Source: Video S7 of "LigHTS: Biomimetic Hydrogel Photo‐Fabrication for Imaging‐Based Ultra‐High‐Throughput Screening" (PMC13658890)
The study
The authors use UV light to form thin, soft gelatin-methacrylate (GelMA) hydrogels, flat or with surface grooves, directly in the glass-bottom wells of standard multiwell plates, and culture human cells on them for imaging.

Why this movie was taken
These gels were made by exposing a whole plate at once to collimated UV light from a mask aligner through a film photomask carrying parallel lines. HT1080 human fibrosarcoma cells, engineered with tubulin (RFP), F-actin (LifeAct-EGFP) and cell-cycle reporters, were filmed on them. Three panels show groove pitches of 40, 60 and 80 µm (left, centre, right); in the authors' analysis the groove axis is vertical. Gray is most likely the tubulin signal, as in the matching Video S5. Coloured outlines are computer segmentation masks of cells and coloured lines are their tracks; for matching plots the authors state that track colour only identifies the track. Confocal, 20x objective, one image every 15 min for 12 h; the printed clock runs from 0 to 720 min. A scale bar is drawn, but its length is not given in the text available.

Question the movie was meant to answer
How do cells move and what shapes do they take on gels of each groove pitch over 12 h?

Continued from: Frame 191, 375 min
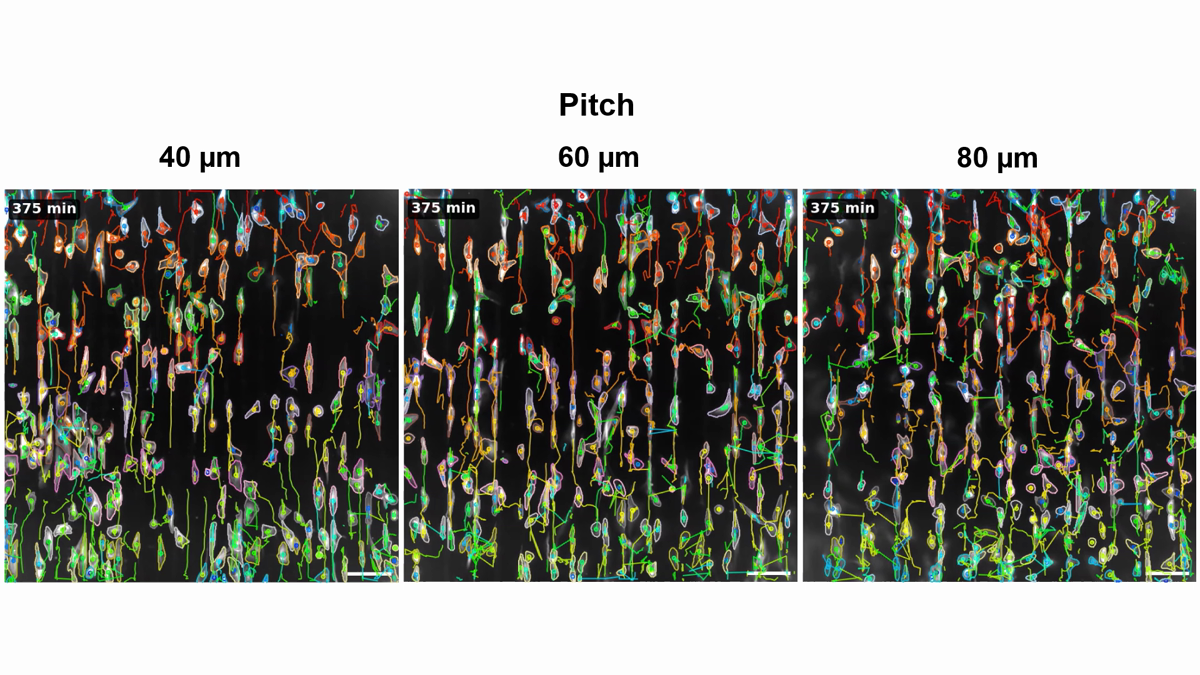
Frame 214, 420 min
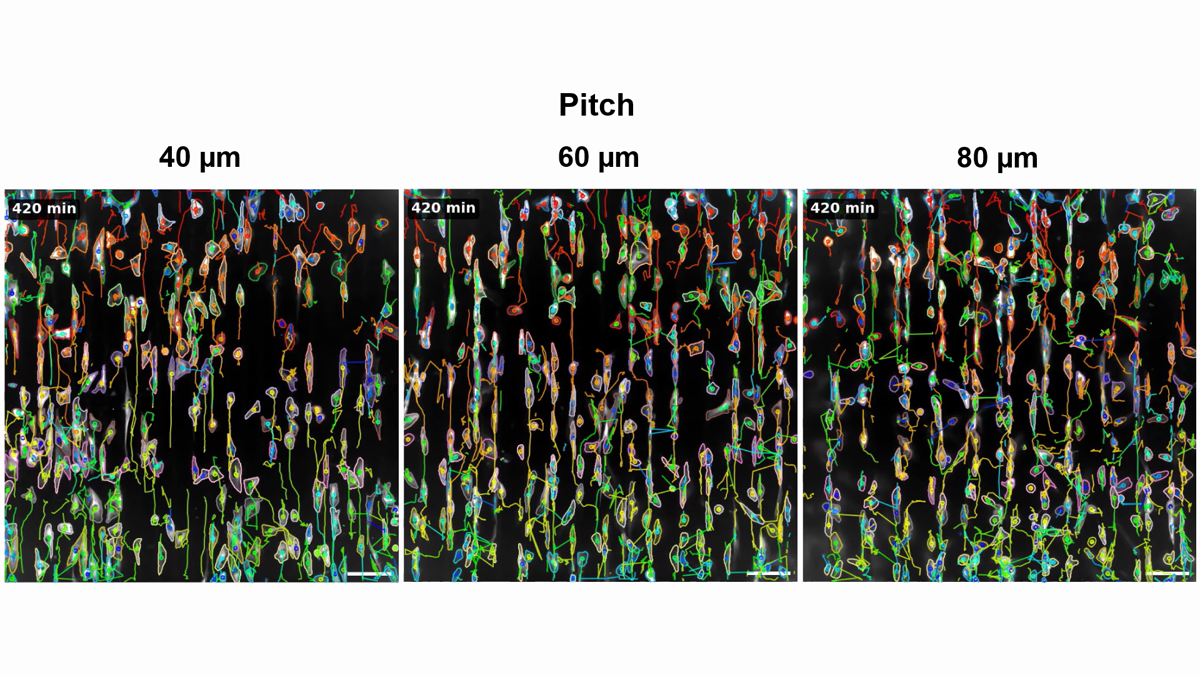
Two HT1080 behaviours run to completion here: a division and a probable change of lane. At 40 µm, the sphere on the right, round for about an hour, has split into two touching daughters by 390 min, and both remain there at 420 min. A long axial cell thus gave up its shape to divide, and its daughters begin compact, without an axis of their own.

At 60 µm, the bright oblique cell on the left keeps an arm toward its former file at 390–405 min, then loses it; at 420 min its compact body lies in the neighbouring groove, below the spindle it had touched, and its old place is empty. It probably transferred its grip and let actomyosin pull the rear across. The outlines of the two cells merge, so identity is likely, not certain. The slender oblique body near the centre remains extended.

At 80 µm, the cell on the right that had lain across the lane since about 150 min still does so at 405 min but is drawn in toward its starting file at 420 min. Bridging for over four hours therefore ended without crossing. The files persist. At 40 µm, the cell that crossed stays beside its new neighbours as a broad triangle, and the crowded lower-left group changes little.

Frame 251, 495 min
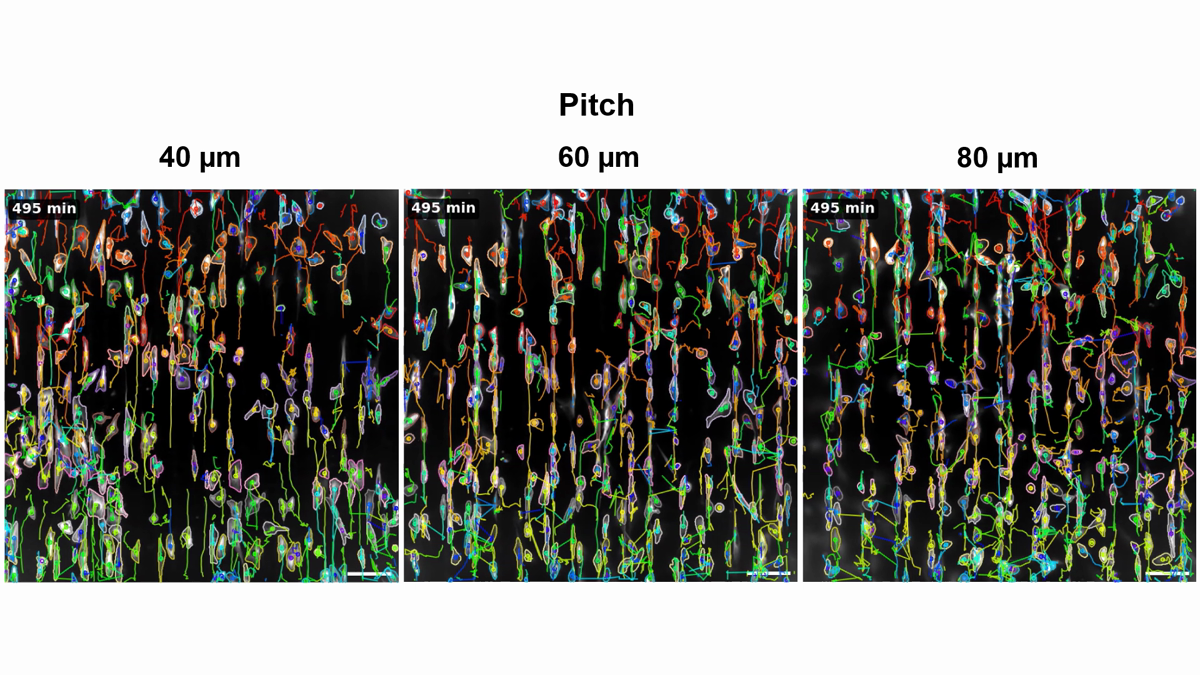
The HT1080 cells remain guided but not locked to the grooves, and they keep dividing. At 40 µm, right of centre, a former spindle cell that is a single rounded body at 420–435 min becomes two touching bodies, stacked along the axis, at 450 min, and both persist, so this is very probably another division. On the right, the two daughters from the earlier split move apart, one slipping down the groove. In the lower right, cells lengthen into larger, tapered bodies by 480–495 min, mostly along the axis and partly obliquely, probably because the front extends while the rear stays attached. Near mid-field, the cell that crossed lanes keeps a broad, angular shape, so its sideways adhesions probably hold over neighbouring features. The crowded lower-left group also persists.

At 60 µm, the slender oblique body near the centre is still extended, more than six hours after it appeared, although neighbouring outlines overlap it. Some bridges therefore seem to last far longer than others, without giving a crossing.

At 80 µm the cell that had bridged the lane on the right is back on its starting file by 435 min. A large angular cell is outlined nearby, across the space between files, by 480–495 min. The files remain.

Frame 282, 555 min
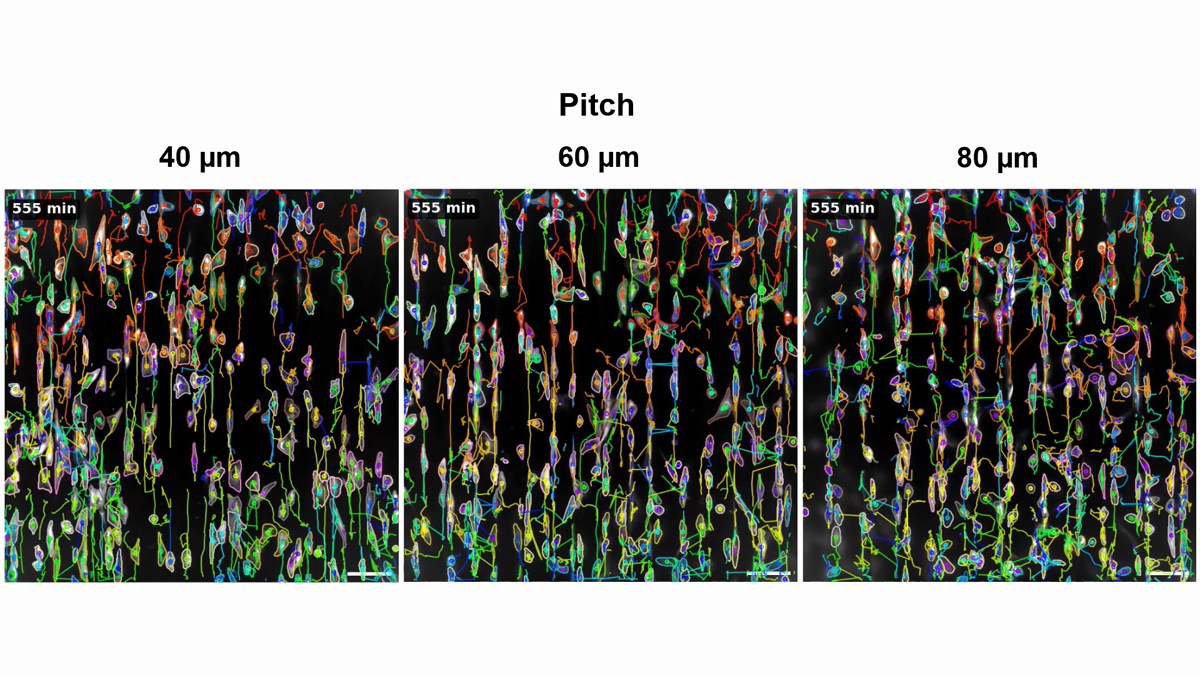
The HT1080 cells are still remodelling their sideways attachments, and at 40 µm two neighbouring outcomes show up again. In the lower right, a cell that reached across the grooves at 495 min has lost its side arm and is compact by 555 min, which fits release of one foothold followed by actomyosin contraction. The angular mid-field cell, in contrast, stays broad and looks more spiky at the end, so it probably keeps several competing protrusions instead of one front. On the right, a slender axial cell is outlined from 510 min and holds its shape for at least 45 min. A dim body was already there, so detection may have caught up with it.

At 60 µm, the oblique cells persist near the centre and right with little net travel. At 80 µm, several compact, rounded cells sit between files in the right mid-field. Weak spreading or mitotic rounding could explain them. New straight sideways links at 60 µm do not demonstrate crossing.

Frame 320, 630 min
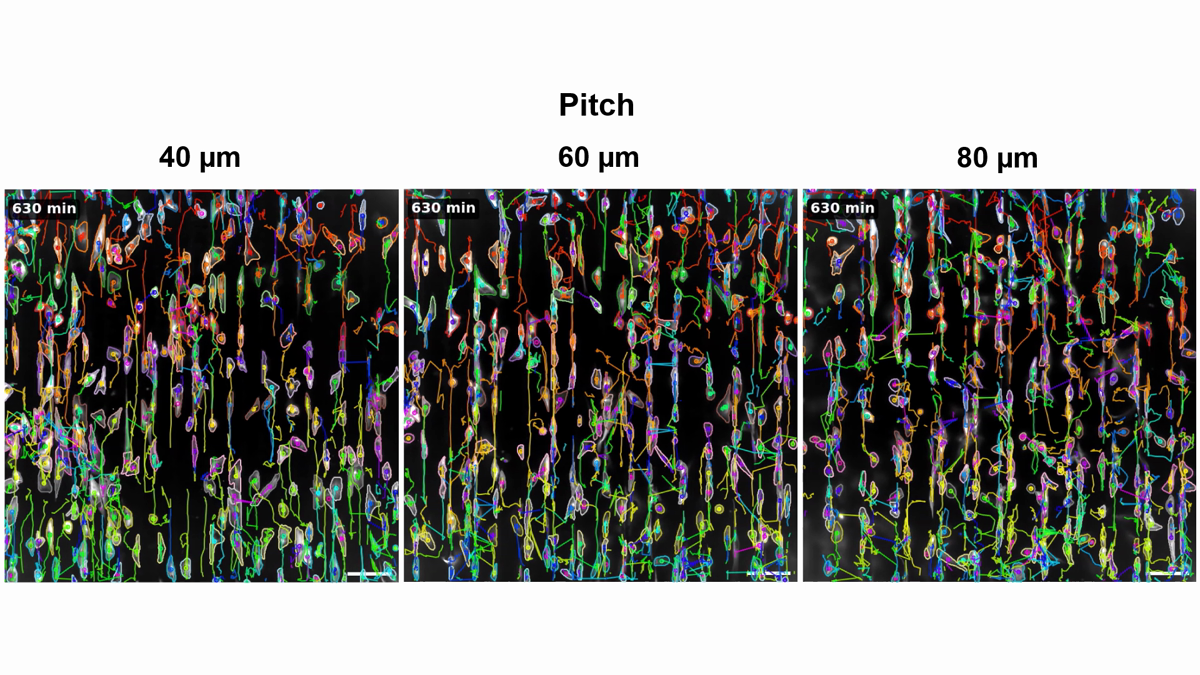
The HT1080 cells keep their axial polarity, but long-held sideways attachments also prove reversible. At 40 µm, the mid-field cell that crossed lanes and had been spread across the grooves since about 375 min is still broad at 585 min and becomes narrow and mostly axial at 600–615 min. It probably released its lateral footholds and contracted or turned axially, so it has changed lane, held several features for over three hours and then taken up the groove axis again. Bridging meanwhile continues elsewhere: near the upper right a multi-armed cell appears by 585 min and persists.

Near the upper left, the long spindle cell stays stretched along the axis to 630 min, with a slender cell aligned below it, so strong elongation can be stable. Just beside them, two compact neighbouring bodies carry new tracks by 615–630 min. They could be daughters, but several cells were already crowded there and no single sphere splits, so this case remains unresolved.

At 60 µm, a slender cell on the upper left becomes shorter and angular while a neighbour spreads into a triangle. At 80 µm, a many-armed cell spreads in the sparse upper-left region, while the files persist.

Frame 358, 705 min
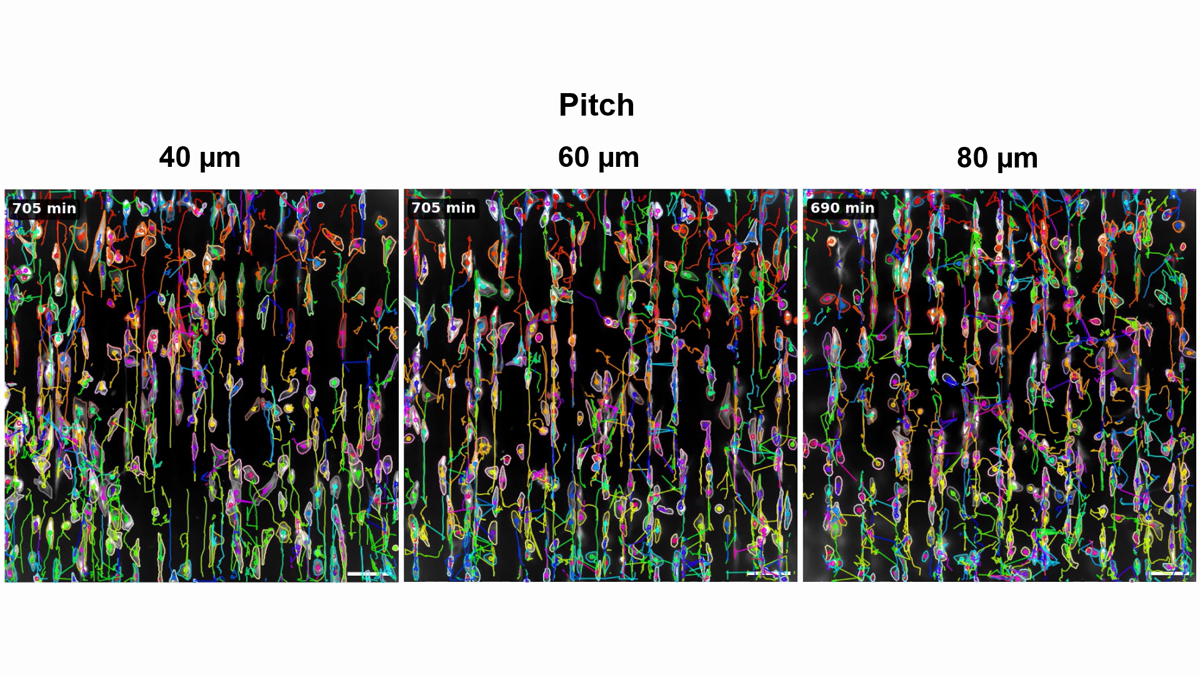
The HT1080 cells keep the same balance of axial guidance and reversible sideways grip as filming nears its end. At 40 µm, the upper-left spindle cell stays stretched for the whole interval, as it has for about four hours, so its front and rear adhesions probably hold that long. In the lower right, a long tapered outline lies along the axis from about 645–660 min and persists; it fits front extension with a retained rear, though two touching cells could be joined. Nearby oblique cells remain. Of the compact pair at the upper left, one member moves away while the other stays; whether they are daughters is still unproven.

At 60 µm, a cell right of centre in the upper field ends further sideways and lower, on an oblique track. Its modest displacement fits crawling, making it a better crossing candidate than the straight links.

At 80 µm, the many-armed cell in the sparse upper-left region is not outlined at 675–690 min, but its body is still visible in the same place with the same long shape. It has not retracted or left; only its detection lapsed. The files endure, so bridging has not erased guidance.

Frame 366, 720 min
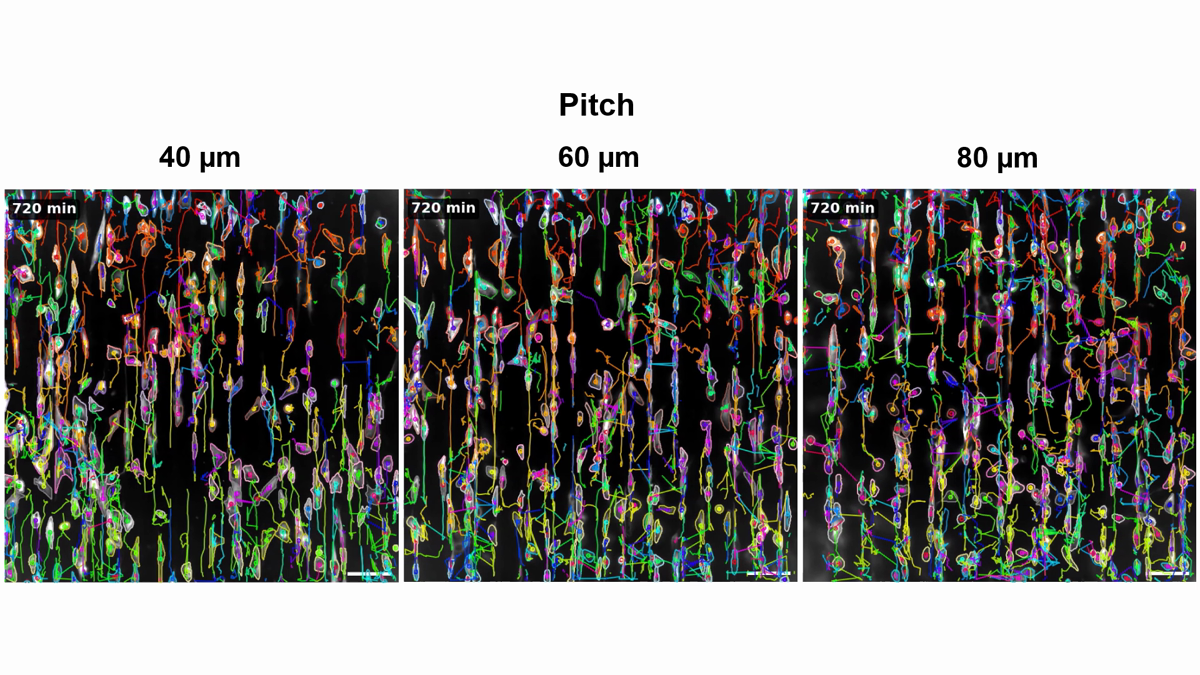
The HT1080 cells end the 12 h still aligned by the grooves and still able to reshape within one 15 min step. At 60 µm, the crossing candidate right of centre goes from angular to compact and rounded at 720 min. It has probably released its footholds, or is rounding for mitosis; the movie ends before either can be shown.

At 80 µm, the cell in the sparse upper-left region is outlined again from 705 min as a long, mostly axial body, matching the signal that had stayed there. A broad, angular cell also becomes outlined at right mid-field by 720 min, over signal already present there, so sideways spreading persists.

Overall, all three pitches favour axial shape and travel, with the clearest files at 60 and 80 µm, while bridging is reversible and long advance is limited to some cells. Lanes are leaky: one 40 µm cell clearly changed lane between 300 and 375 min, and a 60 µm cell very probably did so by 420 min. Cells also divided during filming, seen clearly three times at 40 µm and very probably a fourth. Pitch effects on speed or crossing cannot be ranked by eye, partly because of the doubtful links.

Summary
HT1080 cells grip the GelMA relief, presumably through integrins, and crawl by a cycle of protrusion, contraction and rear release that the grooves bias along their axis; the adhesion and actomyosin steps are inferred, since the movie shows only outlines, tracks and probable tubulin. Contact guidance was already present at 0 min, with many axial spindles at every pitch and clear files with sparse lanes at 60 and 80 µm, where some cells already bridged files. By 135–180 min some cells held straight axial travel, about 0.8 µm/min for a clear example, while many neighbours barely advanced. Sideways holds were reversible: one at 80 µm failed by 30 min, another lasted from about 150 to 405 min and was recaptured by its own file. Lanes could also be changed: a 40 µm cell crossed between 300 and 375 min, stayed broad until 585 min and was axial by 600–615 min. Cells rounded and divided meanwhile, at 75, 390 and very probably 450 min at 40 µm. At 720 min the files persisted.

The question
The movie answers this partly. At all three pitches cells mix axial spindles with compact and angular shapes, and their longer plausible tracks run along the grooves (135 and 180 min). Files are clearest at 60 and 80 µm from 0 to 720 min; at 40 µm they are weak, and some cells spread over neighbouring features. Bridging occurs at every pitch. Real crossing is seen at 40 µm and very probably at 60 µm (345–420 min). No flat gel is shown here, but in the authors' matching Video S5 cells on flat gel move in all directions without axial alignment, which supports topography as the cause. Speed, elongation and crossing cannot be ranked between pitches by eye, because crowding, focus and doubtful straight links differ between fields and there is one field per pitch.

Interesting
First, sideways bridges last very different times, from about half an hour to more than four hours, and end differently: recapture by the old file or transfer to a new one. Adhesion strength or front competition may decide. I am fairly sure of the range, less of exact lifetimes, because outlines can merge; one oblique 60 µm body may have lasted over seven hours. Imaging paxillin with LifeAct-EGFP, then inhibiting myosin II or ROCK, would test this.

Second, alignment and advance are separable: slender axial cells can stay stretched with little travel, such as the 40 µm spindle stretched from about 465 min to the end. A retained rear may limit them. The behaviour is clear, the cause a guess. Traction microscopy, or laser cutting of the rear, would test it.

Third, mitosis interrupts guidance. An axial cell gave up its shape, stayed round for about an hour and left compact daughters (315–390 min). Whether daughters inherit the groove axis is open, since pairs appeared both along and oblique to it. The authors' cell-cycle reporters, with division angles scored on flat and grooved gels, would test this.

Fourth, sparse lanes persist for 12 h at 60 and 80 µm, although bridges reach into them. Cells may prefer one part of the relief, or simply have settled there and rarely leave; I cannot tell which. Z-stacks of labelled gel, with seeding directed to ridges or troughs, would separate these.

